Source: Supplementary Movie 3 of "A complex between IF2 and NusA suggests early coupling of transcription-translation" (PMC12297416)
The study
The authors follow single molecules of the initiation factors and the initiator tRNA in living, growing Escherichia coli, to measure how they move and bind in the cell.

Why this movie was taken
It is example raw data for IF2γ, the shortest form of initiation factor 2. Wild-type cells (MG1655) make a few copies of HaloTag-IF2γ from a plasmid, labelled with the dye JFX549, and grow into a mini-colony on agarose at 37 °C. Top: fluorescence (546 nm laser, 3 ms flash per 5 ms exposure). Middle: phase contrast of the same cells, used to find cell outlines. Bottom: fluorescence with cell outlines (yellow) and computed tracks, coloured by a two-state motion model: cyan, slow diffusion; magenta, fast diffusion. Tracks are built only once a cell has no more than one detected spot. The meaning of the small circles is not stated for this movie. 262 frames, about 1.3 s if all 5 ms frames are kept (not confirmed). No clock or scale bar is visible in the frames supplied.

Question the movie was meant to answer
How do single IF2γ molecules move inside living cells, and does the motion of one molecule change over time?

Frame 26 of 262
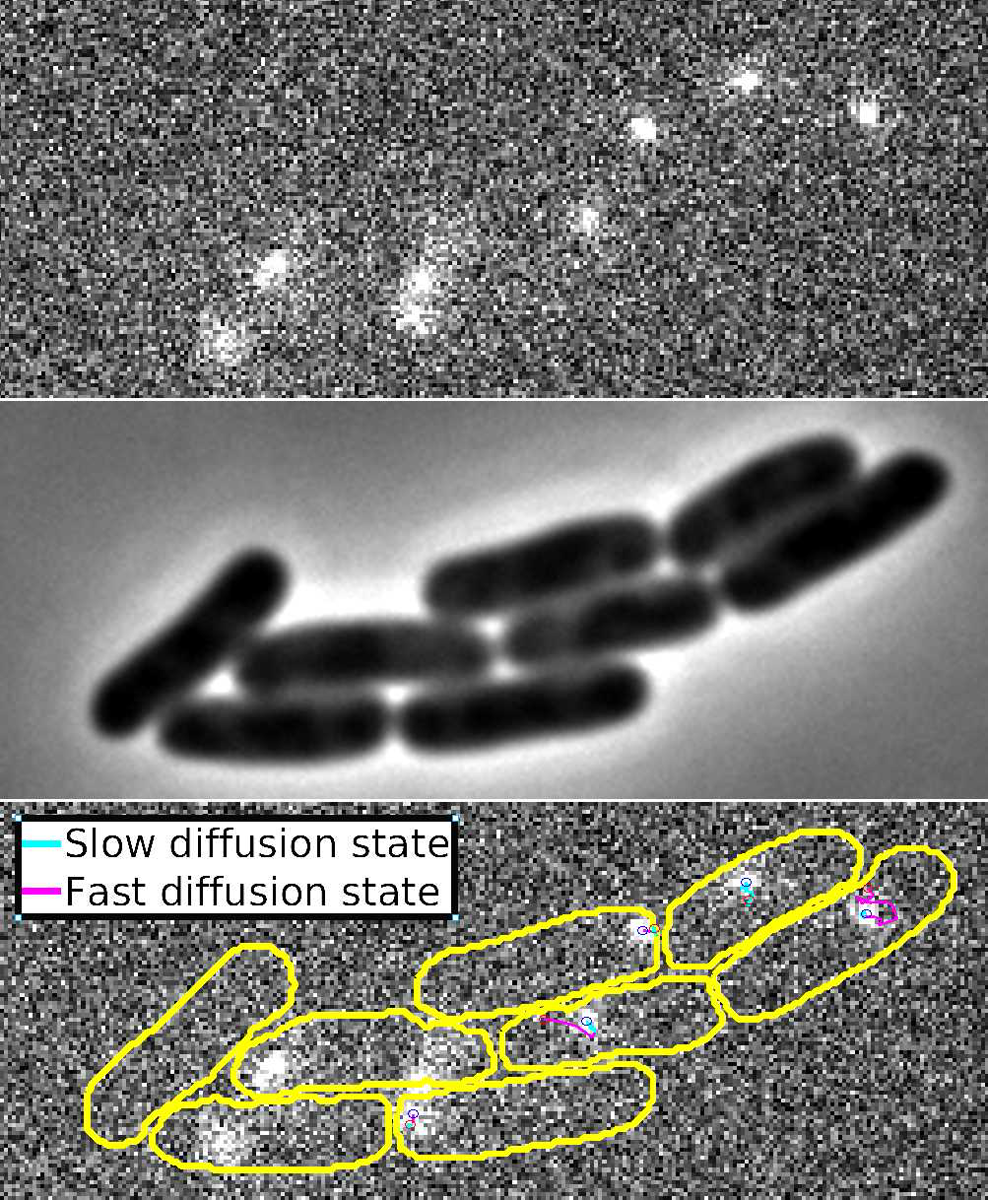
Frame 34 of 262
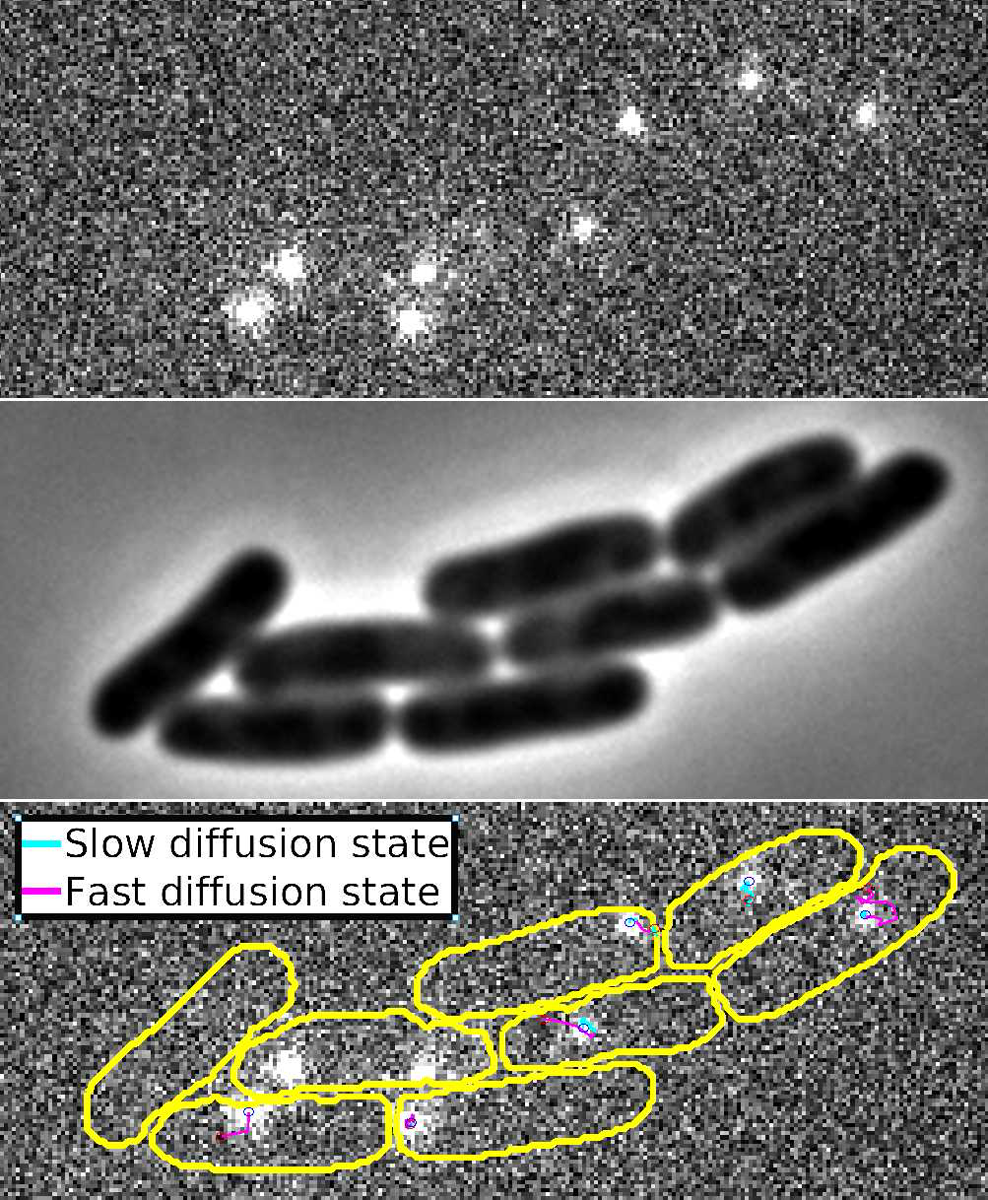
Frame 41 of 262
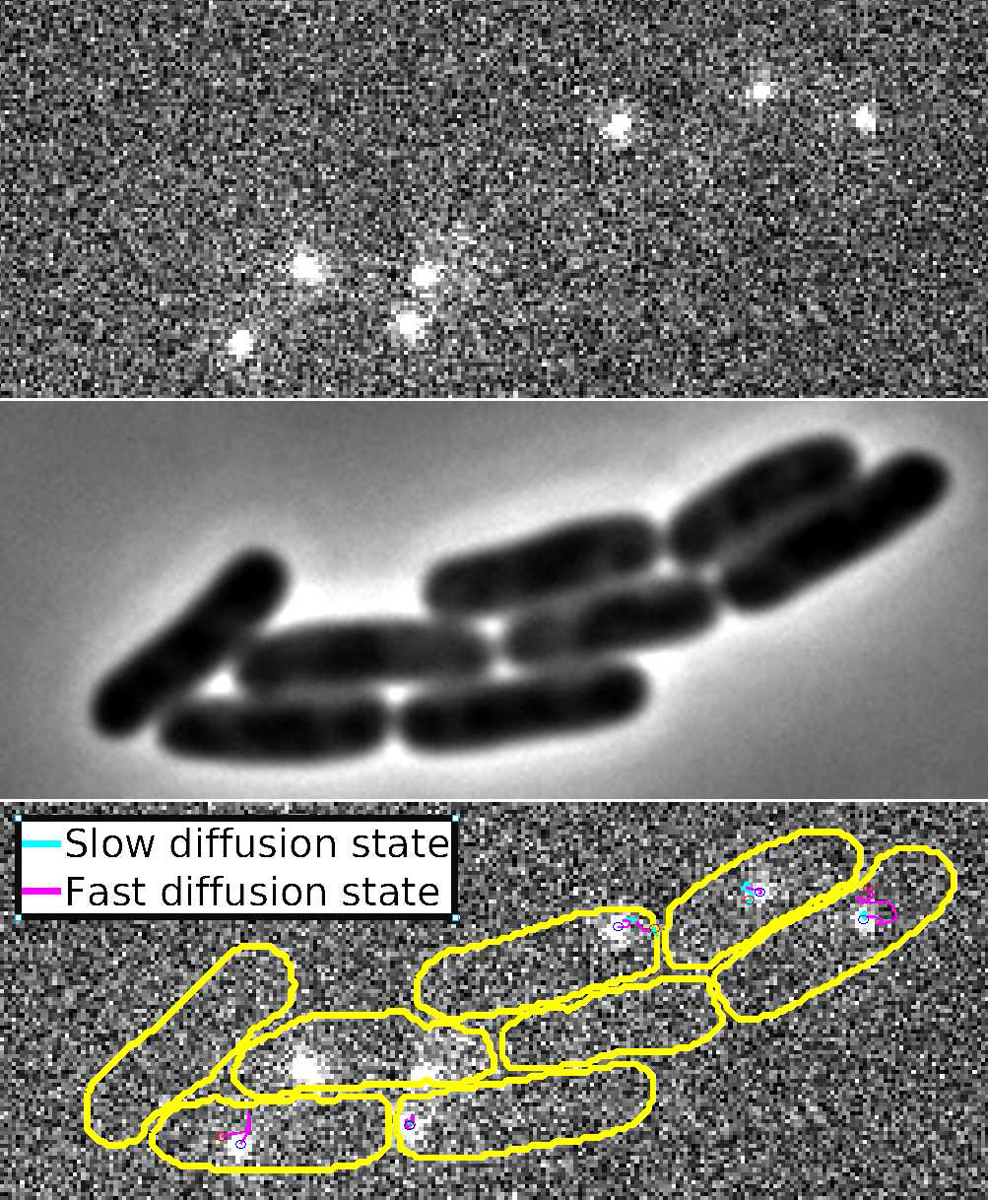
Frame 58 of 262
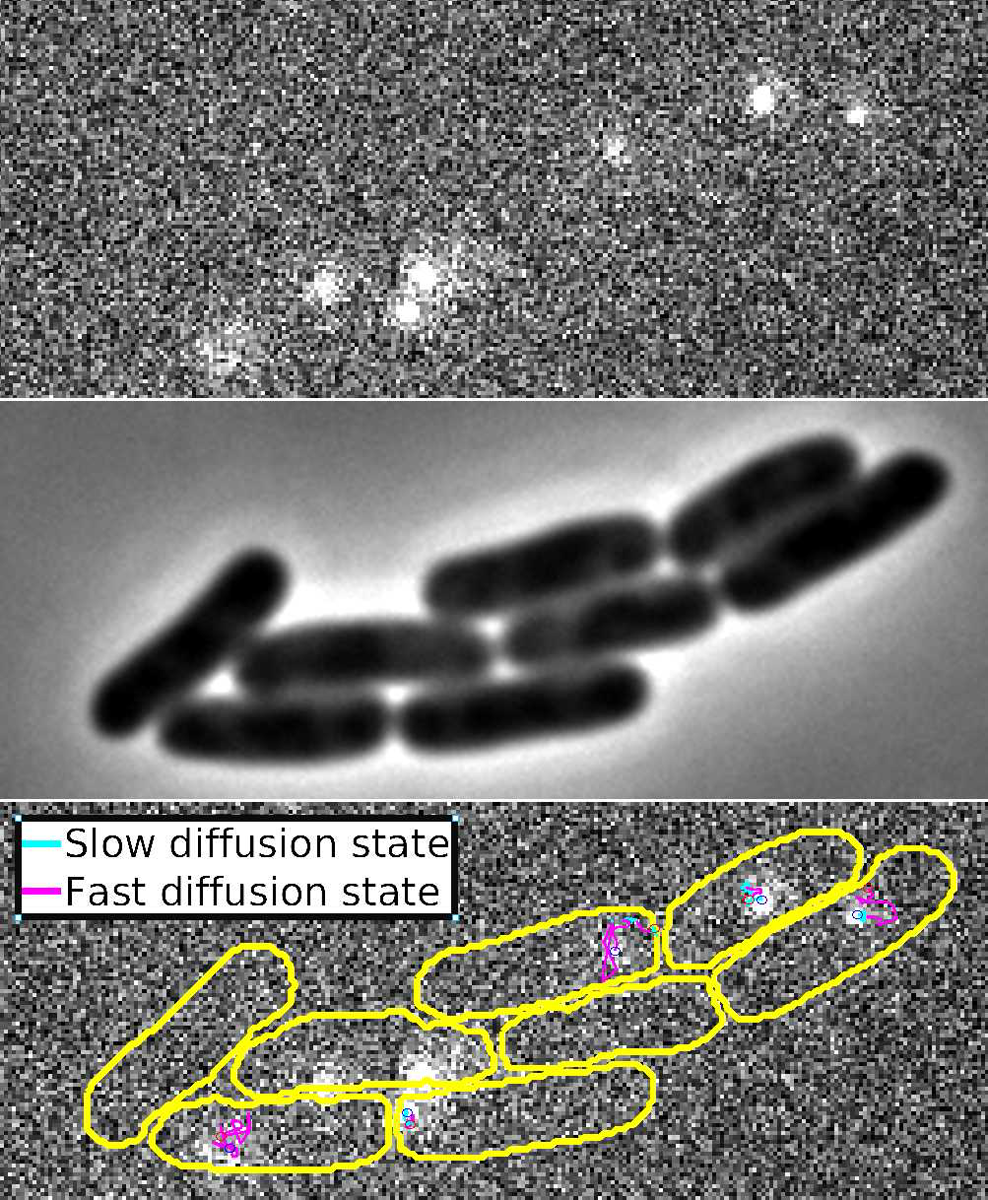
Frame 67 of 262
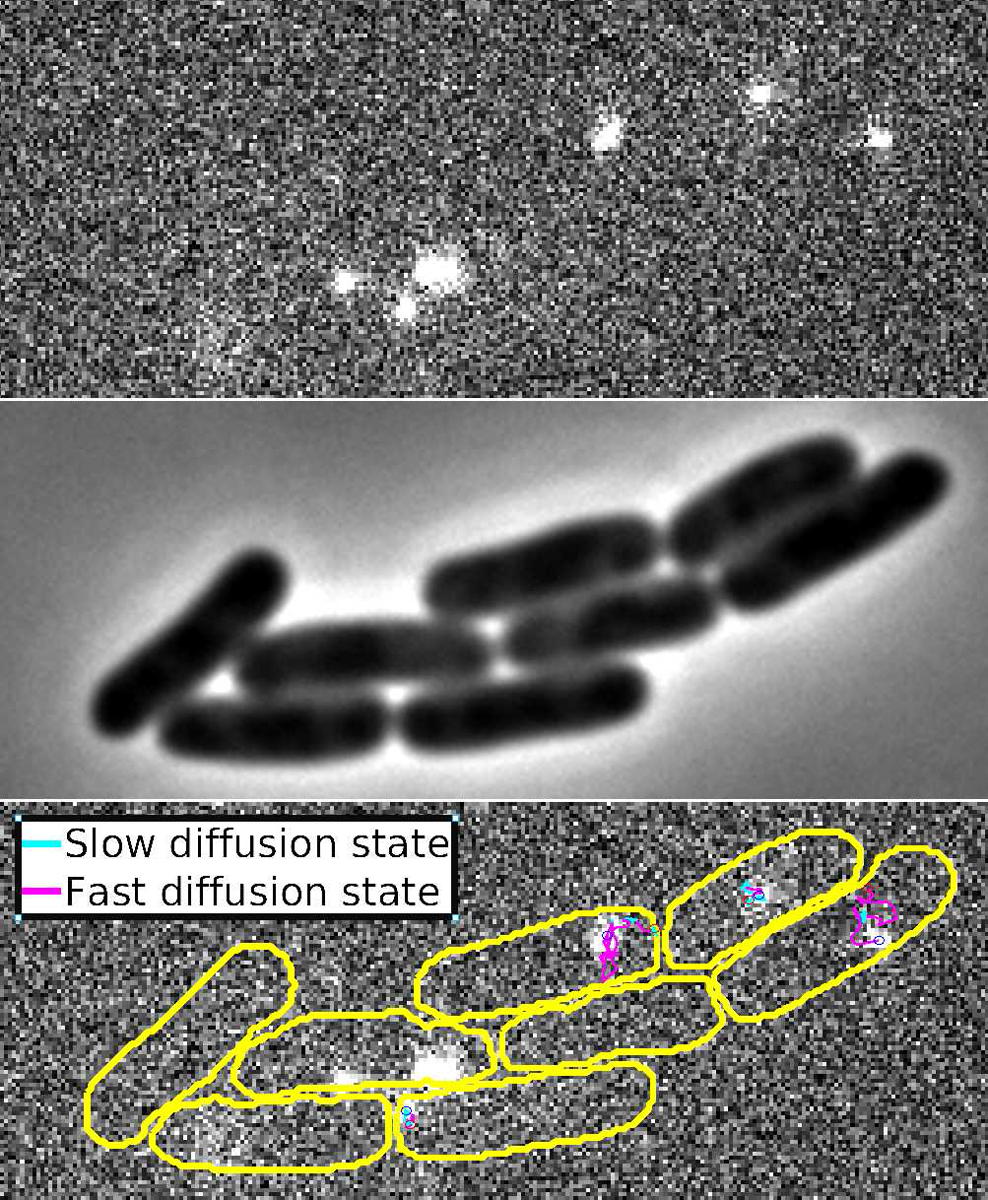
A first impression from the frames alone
Fast-labelled IF2γ molecules each stay within a small part of their cell for hundreds of milliseconds. Seen: after leaving its slow site, the rightmost molecule remains within roughly a quarter to a third of the cell length for about 0.8 s (frames 67-224). It leaves most of the inner half and the outer pole unvisited, although its track is all fast. The lower left molecule stays in one half of its cell for about 0.5 s (frames 1-101). The former pole molecule stays at one end of its cell. Known: a freely diffusing protein moving several µm²/s should spread along most of a short E. coli cell in this time. Inference: the fast state may not be free cytoplasmic diffusion. It could be hindered by the nucleoid, kept in a ribosome-rich zone, slowed by repeated brief contacts, or riding mobile 30S subunits. The notes treated these tracks as ordinary undirected searching and did not remark on the unexplored territory. There are only three molecules, so chance remains possible.

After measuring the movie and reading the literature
Fast IF2 molecules roam only part of cell
Three molecules of a bacterial translation factor drawn as 'fast' did stay in part of their cell, but they also took smaller steps than the average free molecule, and 6 of 6 tracked fast stretches covered no less ground than their own steps predict, so a barrier is not shown, though weak confinement is not excluded.

Initiation factor 2 must search for ribosomes. Diffusing freely near 3 µm²/s, it should cross much of a 3 µm cell in a few tenths of a second. The first reader saw three 'fast' molecules that did not.

Tests still missing come first: no nucleoid stain, rifampicin or free-HaloTag movie exists here, so cause cannot be tested.

The local behaviour is there in 3 of 3 molecules by central range: 0.84 of 2.89, 0.51 of 2.73 and 0.54 of 2.59 µm. The wording holds fully for one. The rightmost path is several tracks, as the paper's own trace of this movie shows (Supp. Fig. 4b), and its full range is half the cell. The lower left molecule is securely followed only to about frame 66.

At 2.8 µm²/s these ranges are too small (P 0.004–0.023), but the steps are too small as well (P up to 0.003). So part of the effect is slowness for the label. When simulations match each path's own steps, P is 0.091, 0.307 and 0.031, combined 0.029. That counts against a wholly ordinary reading. It is weakened by choosing the three after viewing and by a detection cut in the third. In the drawn fast runs taken without choice, 0 of 6 is unusually narrow (combined 0.59).

Other movies give no group deficit: 0 of 4, with IF3 borderline at 0.057. Coverage rises with speed: 17–18% of cell length for IF2γ and IF2α, 28% for IF3, about 40% for IF1 and tRNA. Covering part of the cell is normal for runs of this length.

The cause of the small steps is untested. The paper's 0.5–0.7 µm²/s state, read as factor on a 30S without mRNA, fits only the pole molecule; step-matched D for the other two is 1.2–2.4. Brief binding within 'fast' stretches is another option.

One residue: the pole molecule moves less along than across the cell (P 0.029), with a flat long-axis MSD. My range test would detect a 0.7 µm zone there in only 16% of cases, so it neither shows nor excludes one. Confined motion at ribosome-rich poles is reported for a B. subtilis enzyme complex, while free E. coli subunits are reported to mix with the nucleoid.

The doubt that magenta simply means free cytoplasmic diffusion at the fitted speed is supported for these three molecules. A nucleoid barrier or zone is not shown. Long-axis MSD over the authors' 4051 IF2γ trajectories, with free HaloTag as control, would decide it.

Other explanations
1. Real spatial restriction (polar cap, nucleoid edge, ribosome-rich zone). For: combined p 0.029 on 3 picked paths; pole anisotropy P 0.029, rightmost 0.045; flat long-axis MSD of pole molecule. Against: 0 of 6 drawn runs; rightmost path would have been flagged if held in a 0.7 µm slab and was not at 5% (P 0.091); lower left isotropic and depends on a detection cut; post-hoc choice. About 20%.
2. Riding a free 30S subunit. For: D near 0.5–0.7 in part; 30S itself has a fitted 0.62 µm²/s, 9% component (Supp. Fig. 5c). Against: step-matched D is 1.4–2.2 (right) and 1.2–2.4 (lower left), above that state; only the pole molecule fits (0.4–1.0). Accounts for small steps, not a zone; about 20% as cause for the pole molecule, unlikely for the other two.
3. Detection and tracking selection. For: runs broken, haze in gaps, cut in lower left. Against: pole molecule 75/75. Contributor in 2 of 3, about 50%.
4. Chance at normal D 2.8. Steps too small. <5%.
5. Drift or repeated frames. None repeated; slow molecules hold place. <1%.
Items 2 and 3 can coexist with the best explanation, so figures do not add to 100.

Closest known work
Nearest opened: PMC9827431 (passages), review: B. subtilis RibH complex shows confined motion at ribosome-rich poles, weaker after rifampicin. Same idea; differs in protein, organism and slower motion. Left as new if real: one IF2γ molecule in E. coli with zone-limited motion under a 'fast' label. PMC12297416 (source, opened): same molecules and an intermediate D state; no territory measure. PMC4488752 (passages): polysomes segregate, free subunits mix with the nucleoid. Not opened, abstracts only: PMC8414670 (primary RibH study), PMC11055878 (polysomes do not alter protein diffusion), PMC5770553 (EF-Tu tracking). None on IF2 territory in 3 searches.

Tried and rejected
One continuous 0.8 s fast track: rejected. Undetected excursions as sole cause: rejected for the pole molecule (75/75). Free diffusion at population D: rejected by steps as well as range. General confinement of fast runs: not found, though IF3 is borderline (p 0.057, 2 of 8 runs P<0.1) and 2 of its low runs come from one cell. IF2α runs are wider than step-matched diffusion (median P 0.99), as mixed slow/fast tracks would give, so the single-D model is imperfect and can hide confinement. A check used a 1D model and two D estimates; with covariance D, 1 of 6 main runs had P 0.02 (frames 4–76, which includes the slow stretch). My test in a check gave P 0.00–0.04 for some slow 30S runs, a rough positive control only, as fixed noise and the D floor affect such slow runs. The cell beside the rightmost one has stray detections and was not used. A check printed nothing; its saved results were present. Run splitting is automatic; 30S movie decoded every second frame.

